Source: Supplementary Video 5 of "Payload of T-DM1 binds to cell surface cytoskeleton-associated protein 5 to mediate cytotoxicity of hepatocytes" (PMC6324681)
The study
The authors ask how antibody-drug conjugates carrying the microtubule-binding payload DM1 act on liver cells that have little or none of the antibody's target antigen, using cultured THLE2 human hepatocytes.

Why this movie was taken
It is one of a set of five live recordings comparing untreated cells with cells given trastuzumab, brentuximab vedotin (a conjugate with a different payload), T-DM1 or α-CD22-DM1. THLE2 cells do not express CD22. Here cells had 100 µg/ml α-CD22-DM1 at 37°C for 45 min, then rhodamine-conjugated wheat germ agglutinin (WGA, red, labels the cell surface) was added for 15 min, and cells were washed twice before recording. Single red channel, Leica SP8 confocal; the field looks like a tilted view with black borders. Recording lasted 30 min; the file has 11 frames, so about 3 min apart if evenly spaced. No clock or scale bar is visible in the frames supplied.

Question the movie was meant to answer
Does the shape, size or surface of the hepatocytes change over the 30 min after this treatment, and if so how?

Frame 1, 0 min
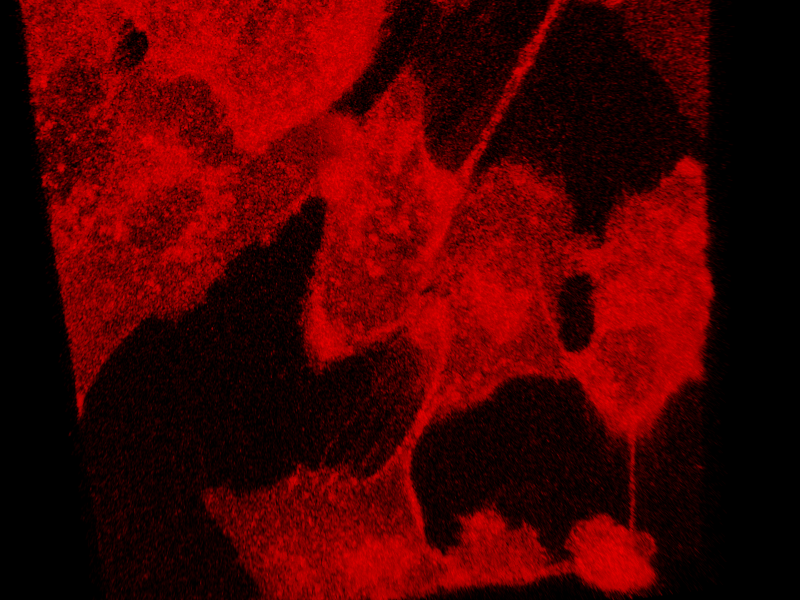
These are THLE2 human hepatocytes, flat adherent epithelial cells whose surface glycoproteins are labelled by wheat germ agglutinin, a lectin that binds sialic acid and N-acetylglucosamine. Their spread shape depends on substrate adhesions, a contractile actin cortex and microtubules, which carry membrane traffic and also restrain contractility by holding the RhoA activator GEF-H1. In other cells, microtubule loss releases it and provokes contraction and blebbing. DM1 blocks tubulin assembly, but these cells lack CD22, so the conjugate should have no specific receptor. The test is whether it nevertheless disturbs the cell surface, through fluid-phase uptake or some off-target binding.

About an hour has passed since the conjugate was added, so this is not an untreated baseline. Most cells are still broadly spread and touching neighbours, with lectin covering their surfaces and cell-free gaps between them. Taut strands bridge several gaps, and faint parallel threads extend from cell margins across the bare substrate; these are probably retraction fibres left as edges withdrew, though ordinary migration makes them too. At the lower margin, a small, compact, lobed cell or fragment and a knobbly neighbouring edge suggest local rounding or blebbing. One frame cannot say whether treatment caused this, or whether it is progressing.

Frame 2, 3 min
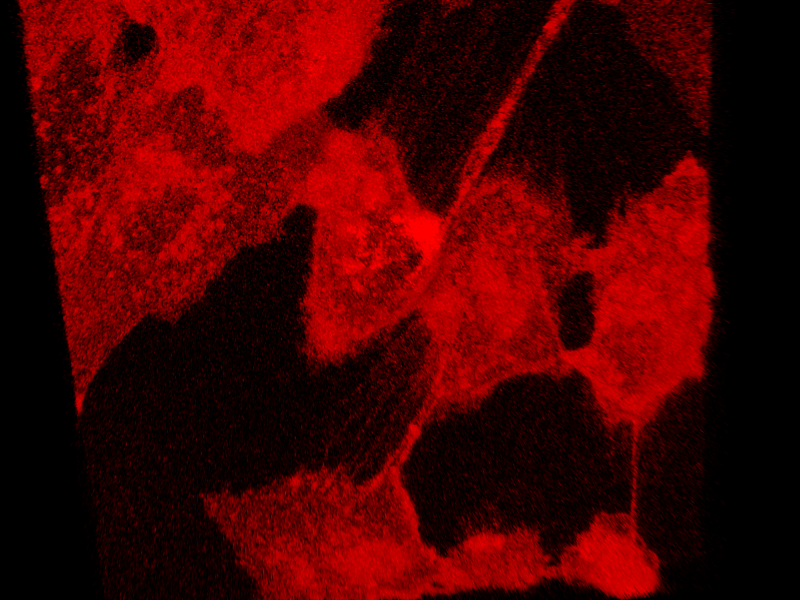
The central hepatocyte is contracting. Within about three minutes it has withdrawn the pointed protrusion it extended into the upper gap, leaving a blunter margin with faint wisps ahead of it. Its lower border has pulled in where it meets its neighbour, and parallel threads now run up into the vacated notch, which strengthens the retraction-fibre reading: the membrane stays tethered at old adhesions as the cell body leaves. Lectin has become concentrated at the margin beside the long bridging strand, probably because slack membrane is folding or thickening there, though clustered internalised lectin could look similar.

Actomyosin pulling against weakening adhesions would explain this. GEF-H1 release after DM1 acts on microtubules is one possible trigger, but ordinary migration also retracts protrusions this quickly. The small lobed cell and its knobbly neighbour have reshaped their bulges, so their surfaces are active. The large spread cells are giving ground too, more quietly: the small opening between the left-hand hepatocytes has roughly doubled in area, and the right-hand pair have begun to draw in their upper edges. The pull is already widespread, and strongest in the central cell.

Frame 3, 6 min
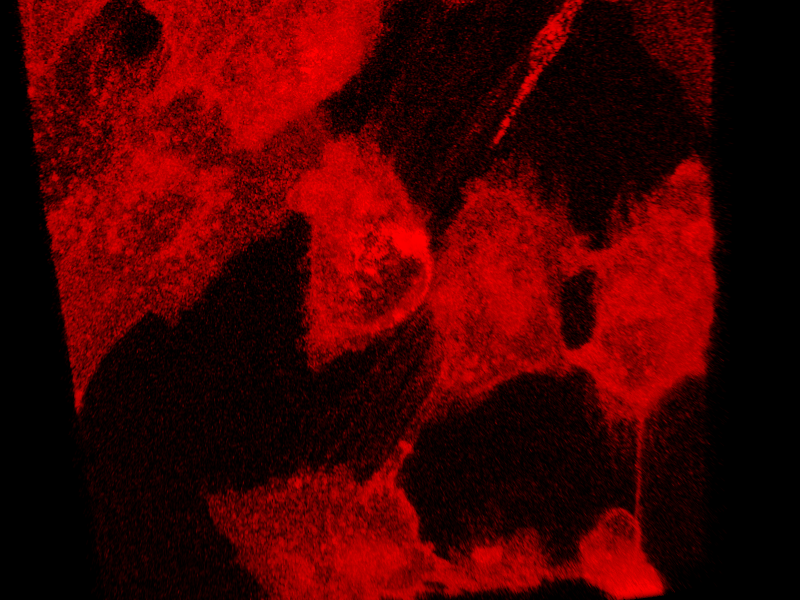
Tension is now breaking the links between cells. The long strand has let go of the junction between the central hepatocyte and its neighbour and recoiled most of the way up the gap, leaving a tapered, beaded free end. The lower strand has drawn together into a small knob near the bottom cell, with only a faint, thinner trace continuing to the neighbour. The two may have been one process running along that junction, which failed there; loss of adhesion, contraction, or loss of microtubule support inside it could each explain this. In the companion recording that file order makes the untreated one, a thick strand also detaches and recoils, so this event alone does not point to DM1.

Where the strand lay, the central hepatocyte now has a smooth, convex margin with a lectin-rich rim, probably membrane folded or heaped up over a contracting cortex. Its opposite side remains angular, so it is rounding locally. The small lobed cell has merged its bulges into one rimmed dome, consistent with a large bleb. The left-hand hepatocytes are pulling apart fastest now: the opening between them has grown to several times its starting area. The right-hand pair keep drawing in their upper edges behind fine fringes.

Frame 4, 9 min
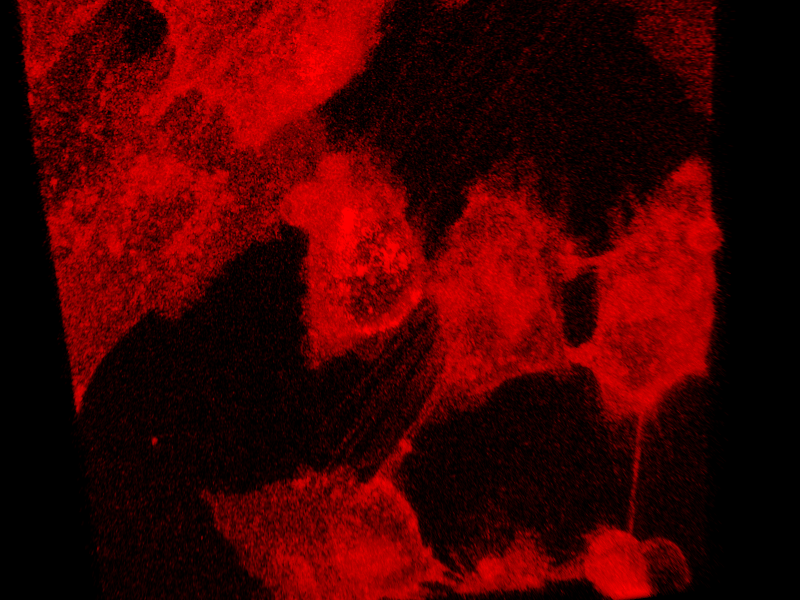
Blebbing is now clearest in the small cell at the lower margin. The dome it carried at 6 min is gone, and a balloon with a thin lectin-labelled rim and dim interior has swollen from its other side. In other cells a bleb swells in under a minute and is pulled back within one to two [PMC4632591], so these are probably different blebs, each lifted off a weakened actin cortex by pressure. Small thin-walled bulges also appear along the central hepatocyte's lower margin, and one at its upper corner has become rounder.

The central hepatocyte keeps its lectin-rich crescent along the lower side, so it is still rounding there, while the clump at the side where the strand lay has dispersed. A lectin-rich mass now lies across the cell, beside the dim and probably nuclear centre; internalised lectin or thicker cytoplasm there could each explain it.

The recoiling strand has left the field. The right-hand cells have withdrawn their upper edges sharply, leaving spiky fringes, and the bridge between them has thinned to a cord. The bottom cell's broad contact with its knobbly neighbour is splitting into separate threads, and taut strands now span a dim window between the left-hand cells. High RhoA-driven contractility would fit, but DM1's role remains unproven.

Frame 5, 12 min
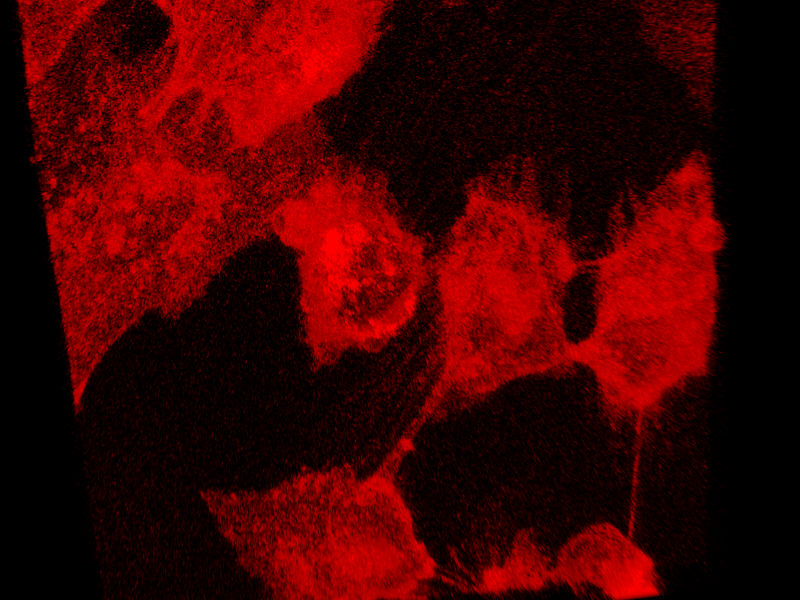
The central hepatocyte is still contracting and pulling away from its right-hand neighbour. Their broad contact at the waist has opened into a narrow gap crossed by only faint material, so the cell-cell adhesions there are probably giving way under tension. Its upper edge has also drawn back and carries small rounded bulges, probably blebs, and a thin-walled bulge remains on its lower margin. The lectin-rich crescent along its lower side has broadened, which supports continued local rounding.

The two right-hand spread cells have nearly stopped withdrawing: their upper edges move little in this interval, behind spiky fringes that are probably membrane still held at old adhesions. The cord between them is fading. The hepatocyte on the far side of the upper gap is drawing its edge back, and the bottom cell is now joined to its knobbly neighbour only by threads, so loss of spread area extends well beyond the central cell.

On the small lower cell the balloon has collapsed, and a rimmed dome has risen on the opposite side. Repeated swelling and retraction implies that its actomyosin cortex can still rebuild and contract, which argues against a simple burst membrane. These signs fit high contractility, though they do not show that microtubules were lost.

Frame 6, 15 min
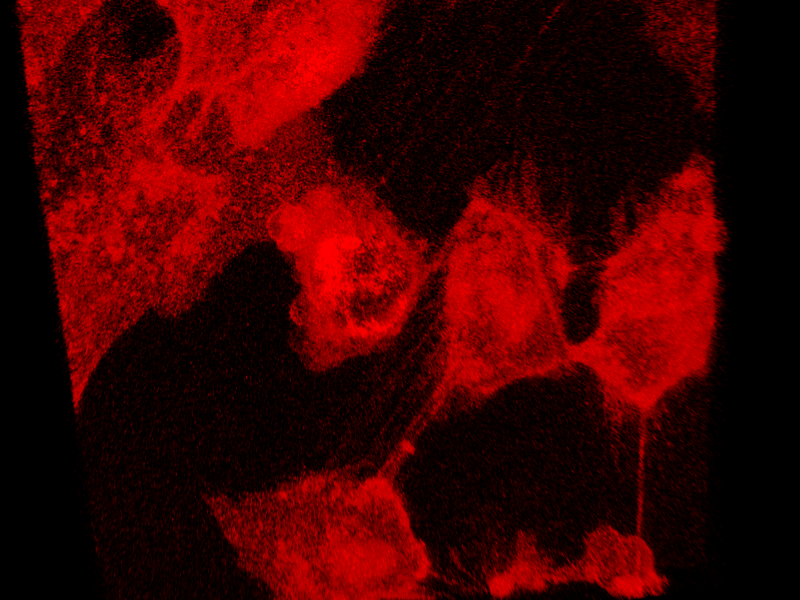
The central hepatocyte and its right-hand neighbour are separating further, now with both cells giving ground. The neighbour's facing margin has drawn back and straightened, and the gap below the waist has widened and is filled with parallel threads, as expected if membrane stays pinned at old adhesions. A short oblique link still joins them near the top of the gap, so detachment is incomplete.

Blebbing has spread to the central cell's free side, where a small rimmed bulge has appeared on a previously smoother margin, and its pointed lower corner has become blunt. The rounded bulge at its upper corner persists. In the small lower cell, the single dome has given way to a smaller cluster of lobes, so its blebs are still cycling. The bulge on the far-right cell, by contrast, stays in place as a rimmed disc, so not every bulge here is a short-lived bleb.

The cord between the two right-hand cells is now a barely traceable thread, probably thinned by the same pulling. Sustained actomyosin contraction would explain these changes; microtubule loss remains a possible, untested trigger.

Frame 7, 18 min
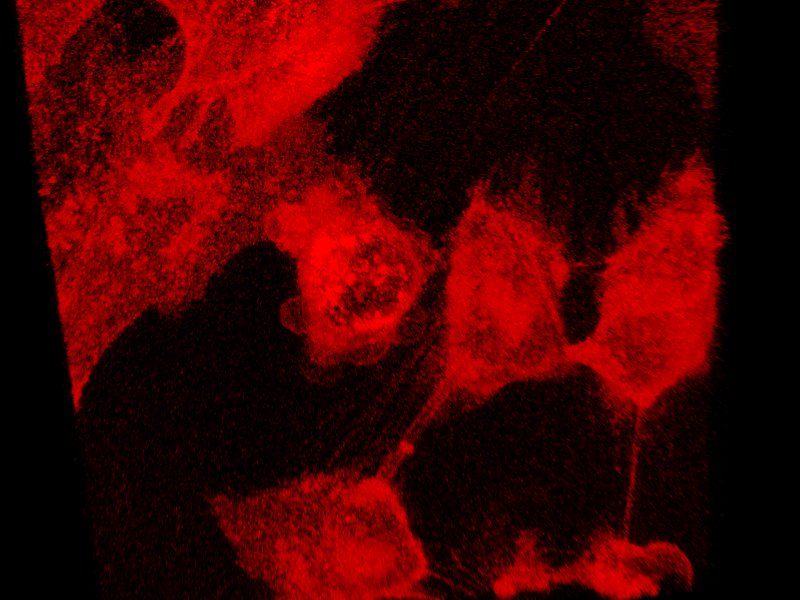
The central hepatocyte has moved from isolated bulges to blebbing along much of its free edge. The small bulge on its outer side has inflated into a thin-rimmed balloon, and several overlapping blebs now line the lower margin, which was fairly smooth at 15 min. Their faint walls and dim interiors fit membrane lifted off the actin cortex by pressure in a contracting cell. The cell body has become more compact, with lectin surrounding a dim, mottled centre; whether those spots are surface folds or internalised lectin cannot be told here.

The oblique link to its right-hand neighbour has faded to a small stub and faint material, so that last contact is probably failing. The small lower cell has replaced its lobes with a large curved bleb on its outer side, and the cord above it has tilted as its lower anchorage shifted, but remains attached.

The larger spread cells show no comparable blebbing, so the response remains strongly cell-to-cell variable. High contractility is better supported; its link to DM1 is still inferred.

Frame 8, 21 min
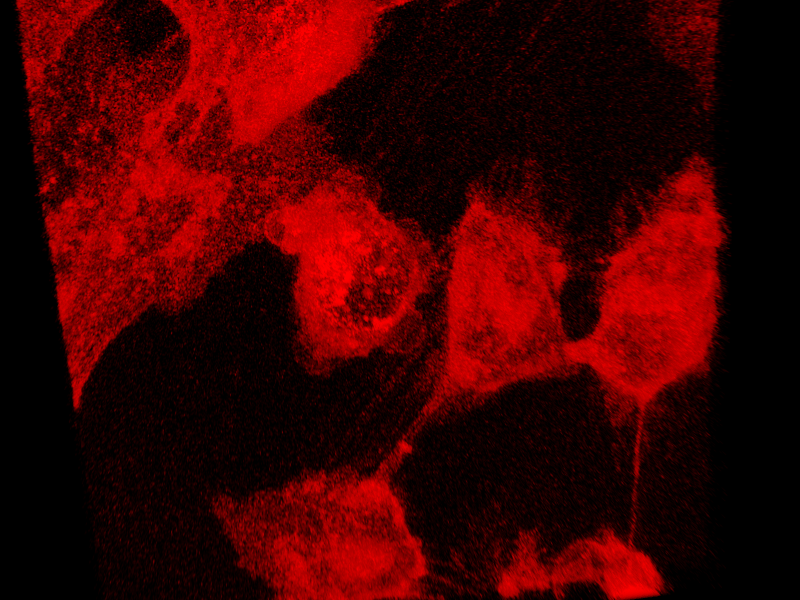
The central hepatocyte is now cycling blebs around its edge more than it is shrinking further. The balloon on its outer side has gone, and the overlapping blebs beneath it have been replaced by a faint fringe and a large thin-walled bleb nearer its right-hand neighbour. Rounded bulges have also risen along the margin facing the upper gap, while the long-standing bulge at its upper corner shows a clearer rim and a dimmer interior. Actin and myosin probably rebuild beneath each bleb and pull it in, while pressure lifts membrane elsewhere. That continuing cortical work makes passive swelling alone less likely.

The small lower cell has also lost its large curved bleb and drawn into a compact arch, still holding its cord. The thinner cord between the two right-hand cells has parted, leaving a short stub on each side, and the faint line crossing the upper gap has nearly disappeared, so both links probably broke or detached.

The left-hand hepatocytes change only slowly: the opening between them is slightly larger and strands still span their junction. Fast surface activity is therefore confined to a few cells while slow retraction is shared more widely. This fits contractility that differs from cell to cell, but does not identify DM1 as its cause.

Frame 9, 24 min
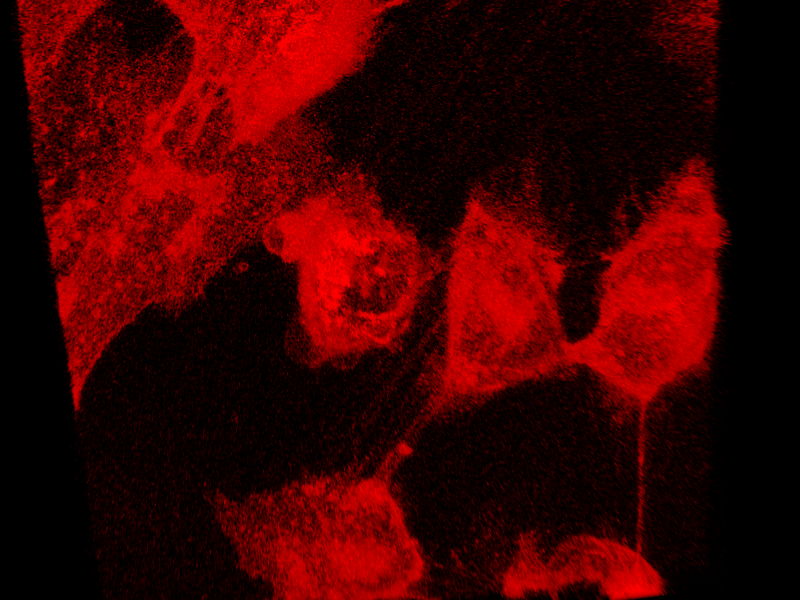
Tension continues to strain the large spread cells on the left. Where two of them meet, more dark windows have opened among the taut parallel strands that already spanned the junction, and the opening beside it has grown again, as expected if contracting cells pull on a junction held at discrete adhesions. A small ring has also appeared at the lower edge of this group, either a tiny bleb or a shed vesicle. The hepatocyte beyond the upper gap has drawn back further as well.

The central hepatocyte keeps its compact shape while its surface turns over. The bleb at its upper corner is rounder and more sharply rimmed, either long-lived or re-formed at the same weak cortical site, while the bulge at its lower right has gone and a faint thin-walled one lines its lower left. The ridge beneath its dim centre has sharpened, probably as surplus membrane folds.

The strand joining its right-hand neighbour to the bottom cell has thinned almost to a gap. The small lower cell has spread its arch into a broader, creased dome. Retraction is shared by most cells in view and vigorous blebbing by only a few; DM1 remains unproven as the trigger of either.

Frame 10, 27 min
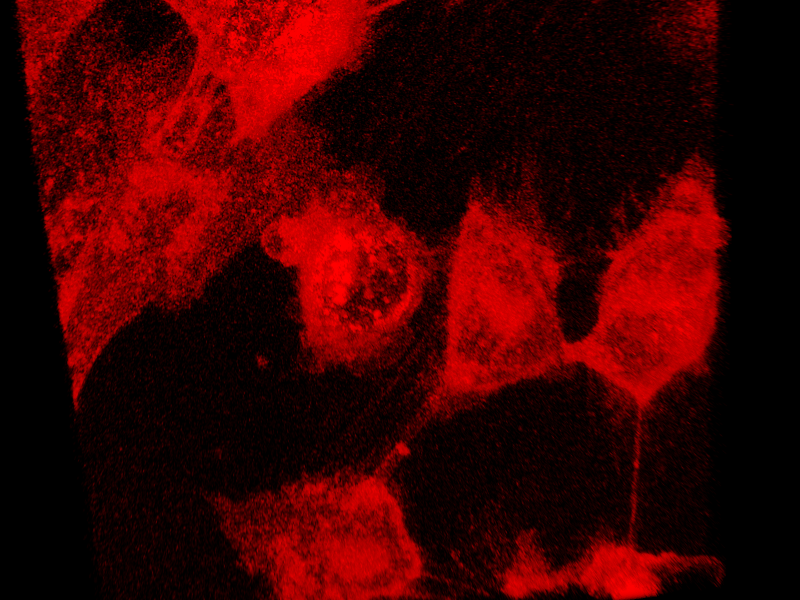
The central hepatocyte is reorganising its lectin-labelled membrane while its compact outline largely holds. The ridge beneath its dim centre has given way to a smoother curved rim, with discrete rounded spots scattered inside and along its lower edge. So the folded membrane I proposed at 24 min was short-lived. The spots could be endosomes carrying internalised lectin around the nucleus, or small blebs and folds on the upper surface; this single label cannot separate them. The bleb at its upper corner persists, now more pinched at its base, while the thin-walled one at its lower left has gone.

The small lower cell has collapsed its dome into a low, dense mass and pushed out a long lobe on its outer side, probably another bleb. Its cord has tilted with it but holds.

The small ring beside the left cells has gone, and a speck now lies in the nearby gap, possibly the same body as a shed vesicle. The strands at the left-hand junction remain, so that strain is sustained.

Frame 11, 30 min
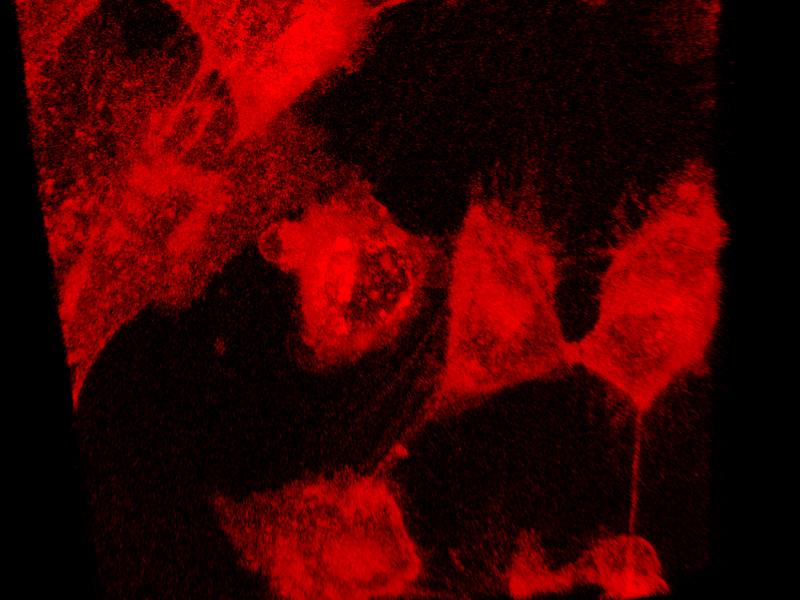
The hepatocytes end the recording still retracted and blebbing, without clear respreading. The small lower cell has withdrawn the long lobe on its outer side and raised a rimmed, dim-centred dome where its cord attaches. Another swelling after retraction implies that its actomyosin cortex is still working.

The central hepatocyte keeps its compact shape, and its upper-corner bleb now shows a clearer thin rim around a dim interior, so that bleb is longer-lived or repeatedly refilled. Its upper margin has sharpened, with a small dark notch opening above the bleb, probably as it draws away from the thin neighbouring membrane. The spots around its dim centre have rearranged but remain ambiguous between endosomes and surface folds.

The left-hand cells open the space between them a little further, and the hepatocyte beyond the upper gap has withdrawn much of what was still visible of it. The speck in the gap appears to have moved, consistent with an unattached vesicle, although its origin is uncertain. Over 30 minutes, most cells here gave up some spread area, while only the central and small lower cells blebbed vigorously. DM1-triggered contractility could explain this, but this movie cannot show microtubule loss or how conjugate entered CD22-negative cells.

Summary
These THLE2 hepatocytes stay spread through a balance between substrate adhesions, cell-cell junctions, microtubules and a contractile actomyosin cortex. Over 30 minutes that balance shifted toward contraction in most cells in view. Retraction was fastest at the start: about a tenth of the originally covered area was lost by 9 min and nearly a quarter by 30 min. From 0 to 9 min the central hepatocyte withdrew its upper protrusion, a long strand detached and recoiled, the right-hand cells drew in their upper edges, and the opening between the left-hand cells grew several-fold. From 9 to 15 min the central cell pulled away from its right-hand neighbour, leaving parallel threads, probably retraction fibres, and began to bleb. From about 15 min it stayed compact while its blebs turned over, and by 21 min the cord between the right-hand cells had parted. The small lower cell raised and withdrew blebs throughout, implying that its cortex could still rebuild.

High RhoA-driven contractility is inferred. Microtubule-depolymerizing drugs do cause blebbing through GEF-H1 and Rho in endothelial cells [PMC7339229], so DM1 acting this way is a plausible trigger.

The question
Yes: shape, spread area and surface all change, but unevenly. The central hepatocyte goes from angular and spread (0 min) to compact (by about 12-15 min) and blebbing (9-30 min). Its right-hand neighbour narrows and largely separates from it, though faint links last to the end. The left-hand and bottom cells remain spread but lose ground, and the hepatocyte beyond the upper gap withdraws most of its visible part. Volume cannot be measured here.

The companion recordings, identified by file order, help with cause. By the same measure, cells lost about 11% of their starting area untreated, 9% with trastuzumab and 13% with brentuximab vedotin, against 24% here and 37% with T-DM1. Untreated cells also retract, leave fibres and let a thick strand recoil, so those events are not specific. Clear thin-walled blebs and rounding stand out in the two DM1-conjugate recordings and were not evident in the other three. This favours the DM1 conjugates as the cause, and holds if this movie is really T-DM1. It is one field per condition, recording began an hour after treatment, frame intervals probably differ and microtubules are unlabelled, so mechanism and entry route remain open.

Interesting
First, the central and small lower cells bleb strongly while neighbours in the same dish only retract slowly. Weaker adhesion, greater drug uptake or cell-cycle stage could explain this. The difference is clear, its cause unknown. Labelled conjugate with tubulin and myosin reporters, tracked per cell, would test it.

Second, bulges differ in lifetime. Those on the small lower cell are new in almost every frame, as expected since blebs elsewhere retract within one to two minutes [PMC4632591], whereas the upper-corner bulge of the central cell lasts from about 9 to 30 min and a disc on the far-right cell also stays put. The lasting ones may lack a rebuilt cortex or be refilled repeatedly. Recording every few seconds with an actin reporter would decide.

Third, a lectin-rich mass and spots lie around the central cell's dim centre from 9 min. Cells in the untreated and trastuzumab recordings also gather lectin beside the nucleus, which favours internalised lectin over surface folds. Small spots occupy less of the cell at the start in both DM1-conjugate recordings, as slower microtubule-dependent traffic would give, but brightness and focus differ between recordings. My confidence is low. Eluting surface lectin with a competing sugar and co-labelling endosomes would test this; recording without lectin would check whether lectin crosslinking itself contributes.

